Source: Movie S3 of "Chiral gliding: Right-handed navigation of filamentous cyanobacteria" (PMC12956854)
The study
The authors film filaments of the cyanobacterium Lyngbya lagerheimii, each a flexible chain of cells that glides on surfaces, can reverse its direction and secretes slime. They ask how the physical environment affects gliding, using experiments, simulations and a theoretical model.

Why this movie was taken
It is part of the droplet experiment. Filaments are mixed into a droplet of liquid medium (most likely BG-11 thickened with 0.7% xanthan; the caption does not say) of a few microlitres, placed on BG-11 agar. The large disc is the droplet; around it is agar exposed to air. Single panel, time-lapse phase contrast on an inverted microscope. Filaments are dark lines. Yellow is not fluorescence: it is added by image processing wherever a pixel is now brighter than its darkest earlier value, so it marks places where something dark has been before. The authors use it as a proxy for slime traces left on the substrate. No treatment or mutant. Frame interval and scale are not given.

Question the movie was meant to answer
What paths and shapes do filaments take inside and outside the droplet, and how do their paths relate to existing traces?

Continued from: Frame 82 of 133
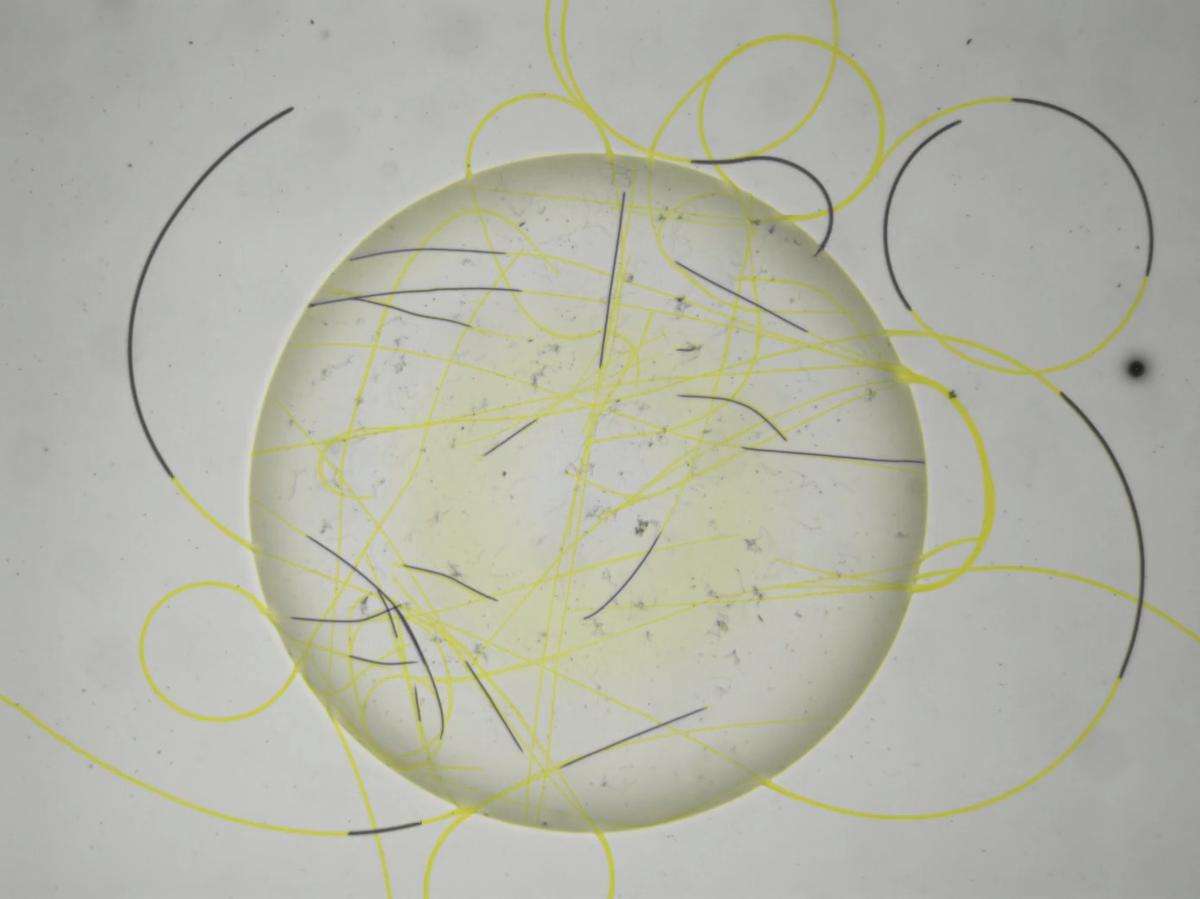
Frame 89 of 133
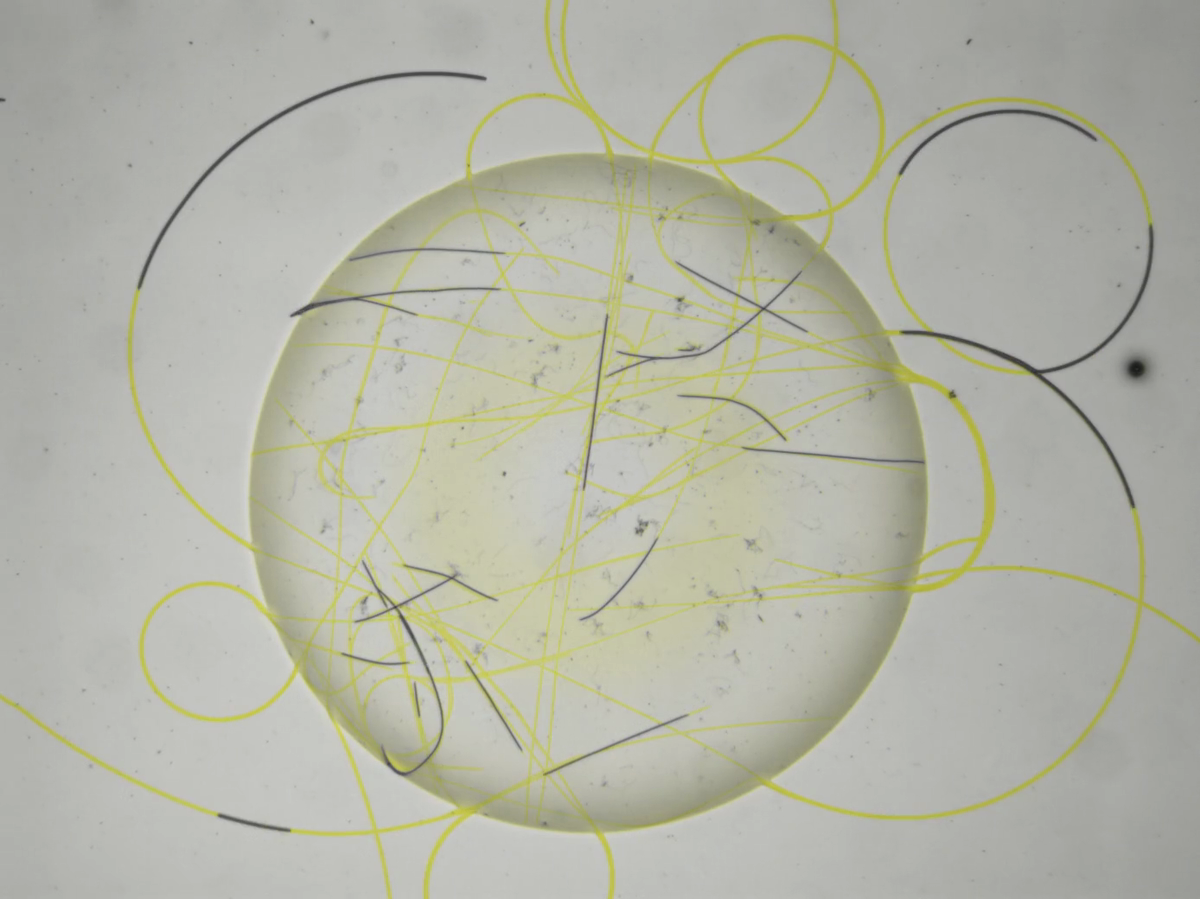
Contact with another filament's body can redirect a gliding filament where a trace alone may not. At the upper right, the rear filament on the ring reaches the flank of the one returning along its anticlockwise trace. Its rear keeps advancing but no tip emerges beyond, so it has probably turned alongside; direct contact or a shared water film could cause this. The other filament closes its circle slightly inside its old track, on fresh agar: trace and bias agree in sign there, but its steering is a little tighter than the trace.

The filament above the droplet re-enters without pausing and straightens at the contact line, again showing easy entry. Deeper in, it bends near a short, almost still filament, perhaps an obstacle.

The looped filament reaches the lower-left margin after reversing and curls clockwise along its inside, where edge deflection and handedness act together. At the upper left, two converging filaments barely breach the edge, while the one at the right remains stalled.

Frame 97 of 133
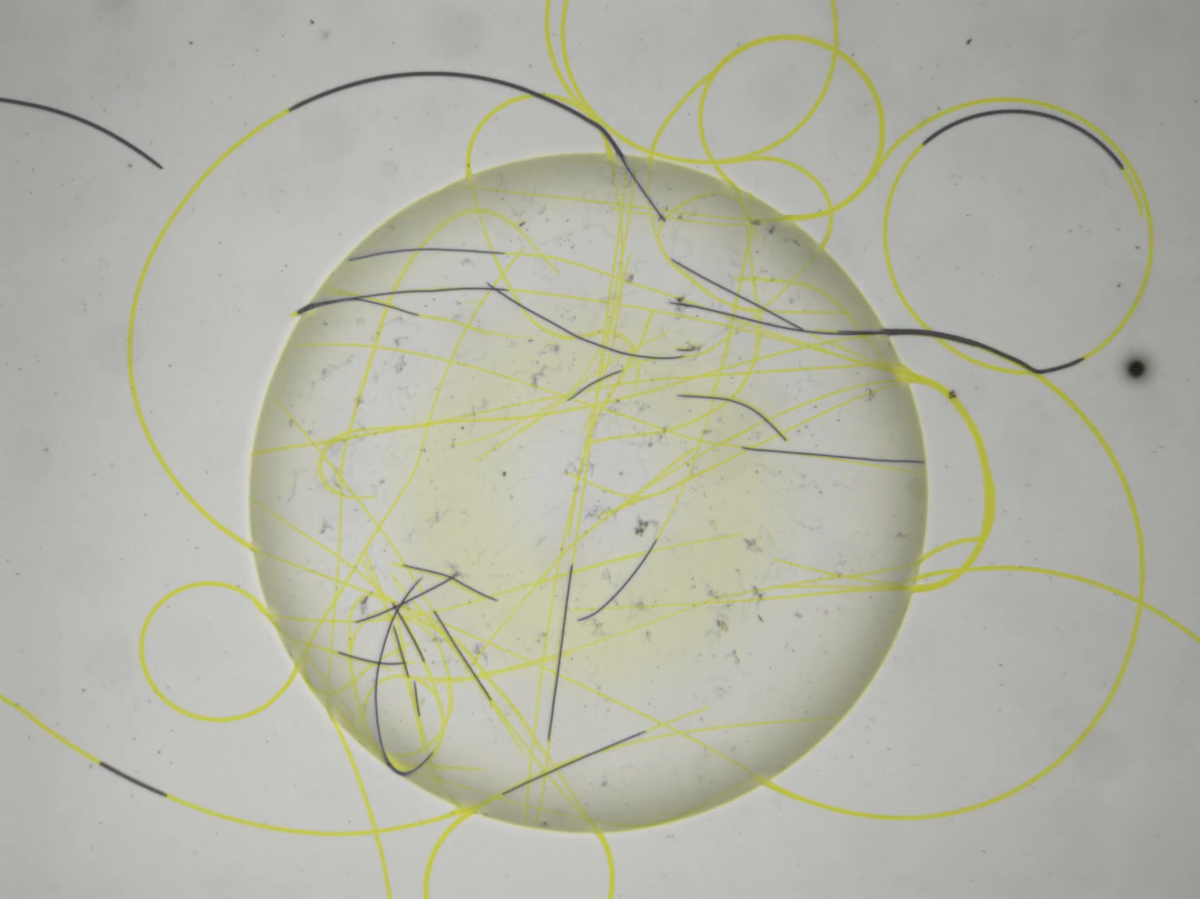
Direct contact or a shared water film does redirect the ring filament: it kinks sharply where it met its neighbour's flank and slides along it into the droplet. Its tip reaches just inside, then reverses, sending its former rear back out through the kink while the neighbour keeps gliding inward. Binding is therefore reversible and polarities stay independent. The other ring filament also reverses on open agar, with no tip contact or edge, which suggests that reversals can be triggered internally.

The longest filament completes its clockwise return, crossing the upper margin without stalling and straightening inside. A newcomer enters from beyond the field, also bending clockwise; it may be one that left earlier on a wide circle.

Handedness is not wholly lost in liquid. The filament I thought might be obstructed passes the short one, itself now shifted, and bends gently clockwise, while the looped one makes a tight clockwise U-turn at the lower-left margin, where the edge probably helps. The right-hand filament remains stalled.

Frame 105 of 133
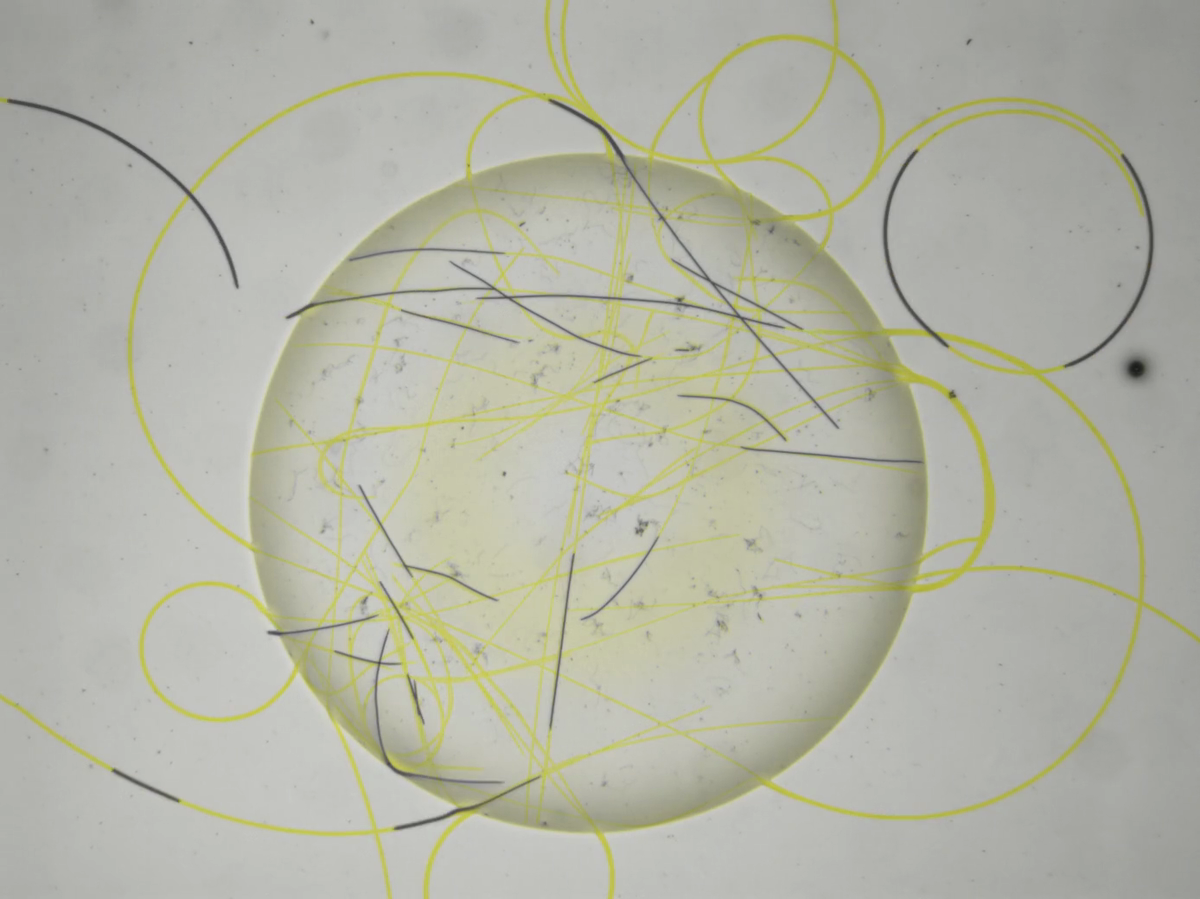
Trace guidance now outweighs handed steering for both ring filaments at the upper right. After reversing independently, each backs anticlockwise along existing track: one slides about a body length down the ring's left side, while the other draws its whole body through the kink and up the right side. Earlier, a filament soon peeled off clockwise from another circle that two filaments had used, so repeated use alone does not explain this; the present ring is about half as wide again, and following its gentler curve probably asks less turning. The released neighbour straightens inside the droplet. In contrast, the newcomer crosses an old trace obliquely and keeps bending clockwise.

The short filament outside at lower left glides outward, then reverses on its own track, away from any edge or filament, strengthening the case for internal timing. Another inside touches the lower margin, pauses and backs away, so contact may still trigger some reversals.

At the used lower exit, a filament emerges and turns onto a trace agreeing with its bias. The looped one also reverses, its former rear running along the inner margin.

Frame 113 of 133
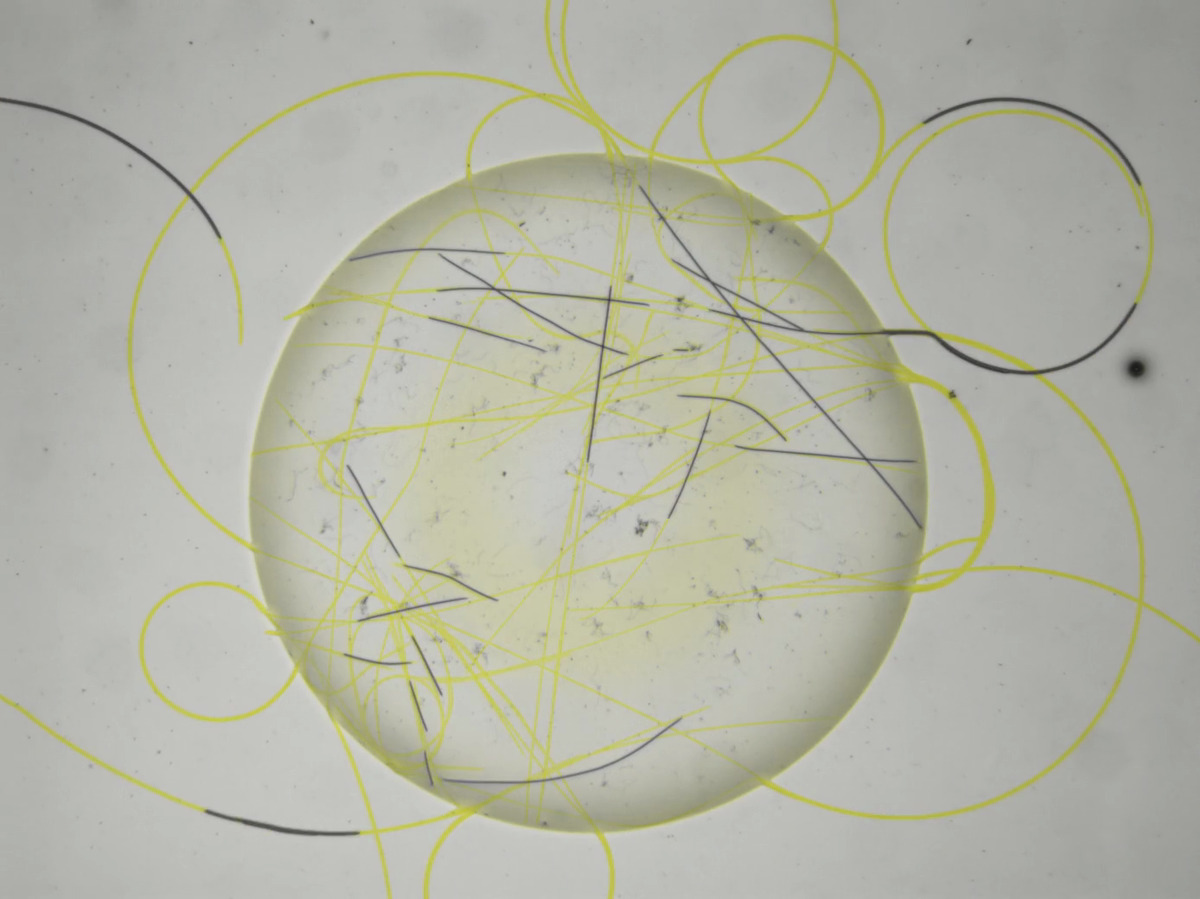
Body contact again steers filaments, now at two places on the air-exposed agar. At the upper right, a filament leaves through the used exit, meets the flank of a ring filament, and slides alongside it in the same direction as one thickened strand; the overlap keeps its length, so the two glide at the same speed. The other ring filament keeps to the outer track, against the handed bias. At lower left, the short filament meets the emerging one head-on. The longer one slides along its flank at undiminished pace, while the short one comes to a halt within two or three frames of contact. The encounter may be stopping it, although a reversal due at that moment would look the same. Contact is not needed for every reversal, since the newcomer advances, then backs along its arc with nothing visible at its tip.

The longest filament crosses the droplet straight but stalls at the right margin, so length does not ensure escape. The filament long held there starts to withdraw slightly.

The looped filament follows the lower margin, then curves inward anticlockwise, not quite on an old trace. Handedness in liquid is therefore less consistent than I suggested; earlier bending or edge deflection may matter.

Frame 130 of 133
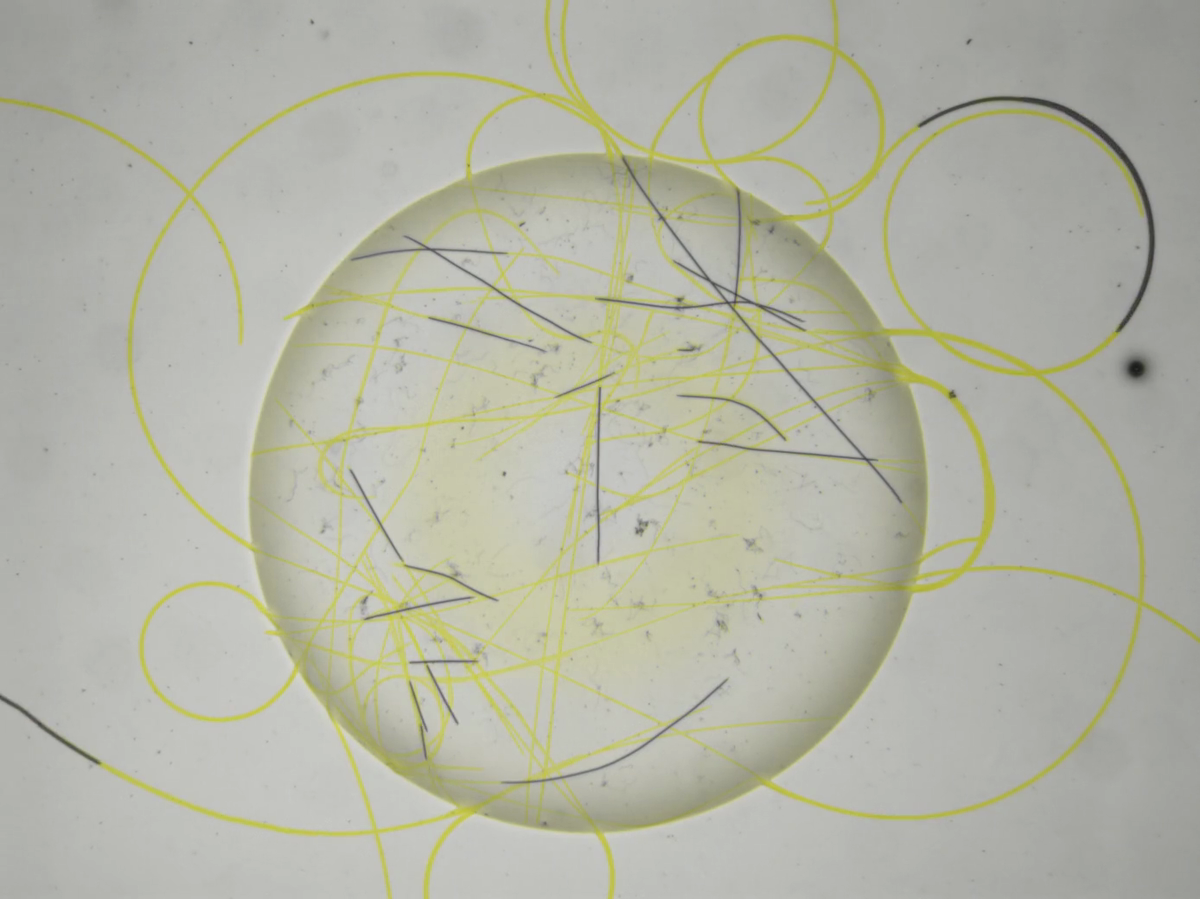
The droplet is confining filaments by making them stall or reverse at its edge, and the ground newly covered per frame falls to less than half its earlier value. The longest filament nearly spans the droplet, so a short retreat from the right margin along its own track brings its other end to the upper margin, where it stalls. Another makes a round trip to that margin and back; a third stops there. The filament long held at the right finally withdraws, a second case of release after a long stall.

On the agar, a head-on encounter ends in joint travel. At lower left the short filament, halted when they met, now moves outward with the longer one at roughly two thirds of its speed, so its tail emerges behind as the other slides ahead. It has reversed or is being dragged; contact probably triggered the change.

At the upper right, the outer ring filament follows old track almost to the droplet, veers slightly clockwise, then reverses without touching the edge. Retracing clockwise, it meets the pair that has left the droplet head-on, and all three overlap in one thick strand. The pair keeps advancing anticlockwise, its front member leading the strand. The newcomer at upper left and another filament that briefly returned from the right back out of view along their tracks.

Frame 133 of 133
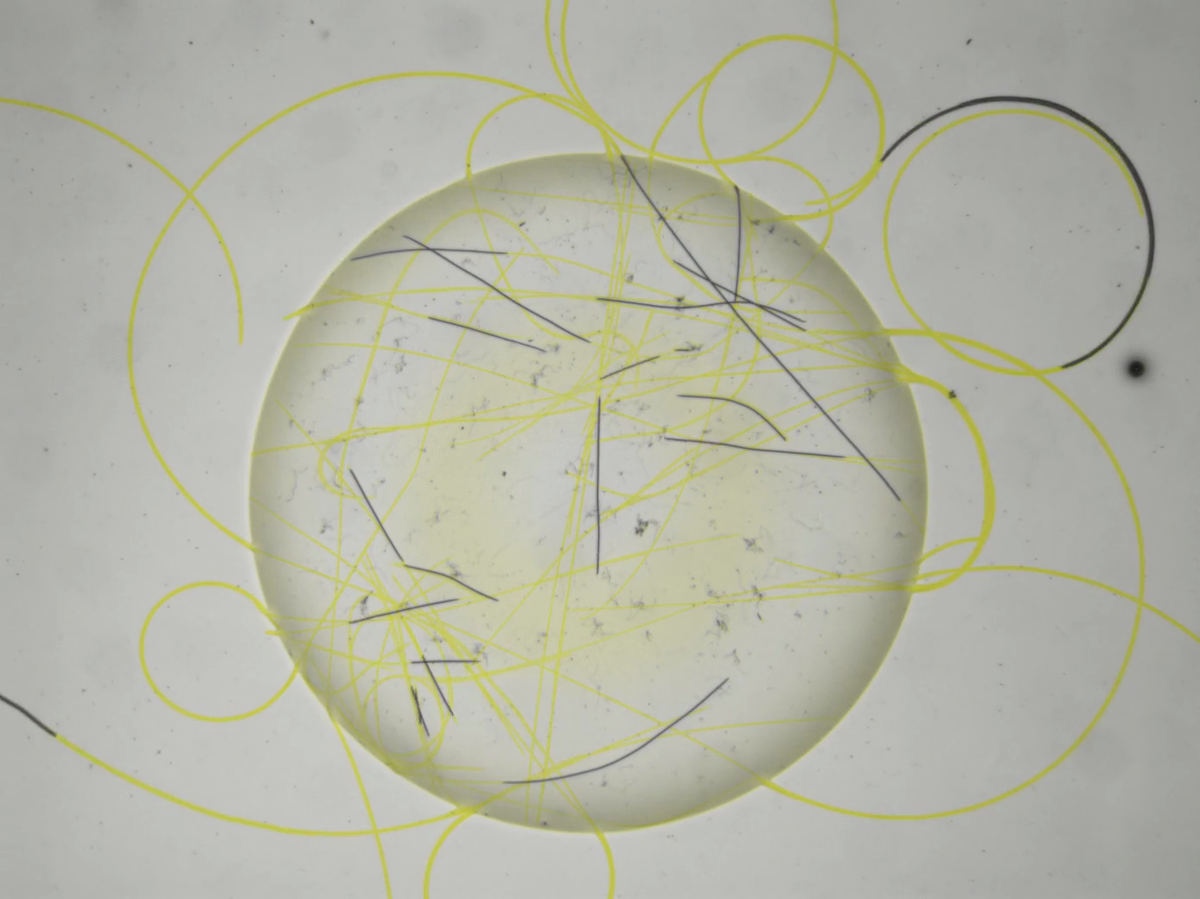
Filaments held side by side on the agar can still glide in opposite directions. The thick strand at the upper right lengthens at both ends: one tip advances anticlockwise along the outer track toward the droplet, while another advances clockwise around the bottom of the ring. The strand darkens and lightens along its length as overlapping bodies should, and this shows who is who: the retracing filament has slid past the whole pair and emerges beyond its rear, while the two pair members keep going the other way at somewhat different speeds. Whether capillary attraction or slime joins them, the binding evidently permits sliding and does not force a common polarity. This head-on meeting therefore ends in passing, unlike the one at lower left, where the short filament keeps leaving in the longer one's direction along the old track.

Inside, the filament released from the right margin glides steadily inward, so its stall left propulsion intact. The longest filament and its neighbour stay nearly motionless at the upper margin. The movie ends with mostly straight tracks in liquid and arcs outside. Outside paths thus reflect clockwise steering, sometimes overridden by existing traces or neighbouring bodies; slime and wetting remain unseparated.

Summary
Each Lyngbya filament is a flexible chain whose cells push together along its length. The leading tip sets the path, the body follows, and a reversal sends the chain back. Times are frame numbers because no interval is given. In frames 1–6, filaments glided inside the droplet on straight or gently curved paths, and the first tips met the contact line. By frame 29, several had crossed onto air-exposed agar and bent clockwise in this view, and two had looped back and straightened on re-entry; more followed. From frames 35–58, reversed filaments either retraced their arcs or left them clockwise, while a bundle followed its thick track. In frames 64–105, filaments followed traces, crossed them, or turned along neighbours. Late on (frames 113–133), several stalled or reversed at the edge while others retraced arcs outside. Surface tension probably resists exit but hardly re-entry: the long filament lost about a third of its speed while crossing outward (frames 9–11). The thin film outside probably lets propulsion steer the chain.

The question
The movie answers the path question clearly and the trace question partly. Inside, paths are mostly straight and cross old tracks freely, with exceptions near the edge and a tight circle at lower left (frame 29). Outside, filaments on fresh agar draw clockwise arcs and loops, with radii from about a fifth of the droplet's to wider than the droplet itself (frames 23, 29, 53, 89); some are first deflected the other way at the edge (frames 16, 23). Traces outside can guide a filament, even against this bias: the bundle retraced its loop (frames 46–52), and single filaments followed earlier arcs (frames 64–76, 105). But others peeled off (frames 40, 46, 82), once from a circle that two filaments had used, or crossed at steep angles (frames 58, 69). Guidance is therefore conditional, perhaps on alignment and curvature more than on use. The marks record past positions, so slime cannot be separated from wetting.

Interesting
First, the clockwise bias follows travel direction: after reversing, filaments left their arcs clockwise instead of retracing them (frames 40, 82). This suggests screw-like propulsion rather than a fixed curl. Rotation is too fine to see here, but in the study's close-up movie of one filament the surface texture turns steadily in one sense as the tip advances. In its evaporating-droplet movie, filaments that lay straight in liquid circle clockwise once it has dried, well inside the old edge, so the thin film rather than the contact line is probably what permits turning. Another cyanobacterium, Phormidium, also rotates as it glides and curves consistently on agar, counterclockwise in that study, which its authors attribute to the rotation [PMC4284469]. I am sure of the bias and fairly confident of the link, but true handedness depends on image orientation. Filming the surface through a reversal would test whether rotation flips with travel.

Second, filaments joined on agar keep independent polarity. A bundle splayed on entering liquid (frames 35, 52), and one filament slid past two others gliding the opposite way in the same strand (frames 122–133). A shared water film probably binds them. Confidence is moderate; changing humidity, flooding the agar and labelling slime would test this.

Third, reversals occur both at the edge and away from any visible contact (frames 6, 97, 105), and a short filament stopped within two or three frames of meeting a longer one head-on, then moved off in the other's direction (frames 110–118). An internal timer that contact can modify is possible but uncertain. Comparing run-time distributions for free, edge-held and colliding filaments of known length would test it.

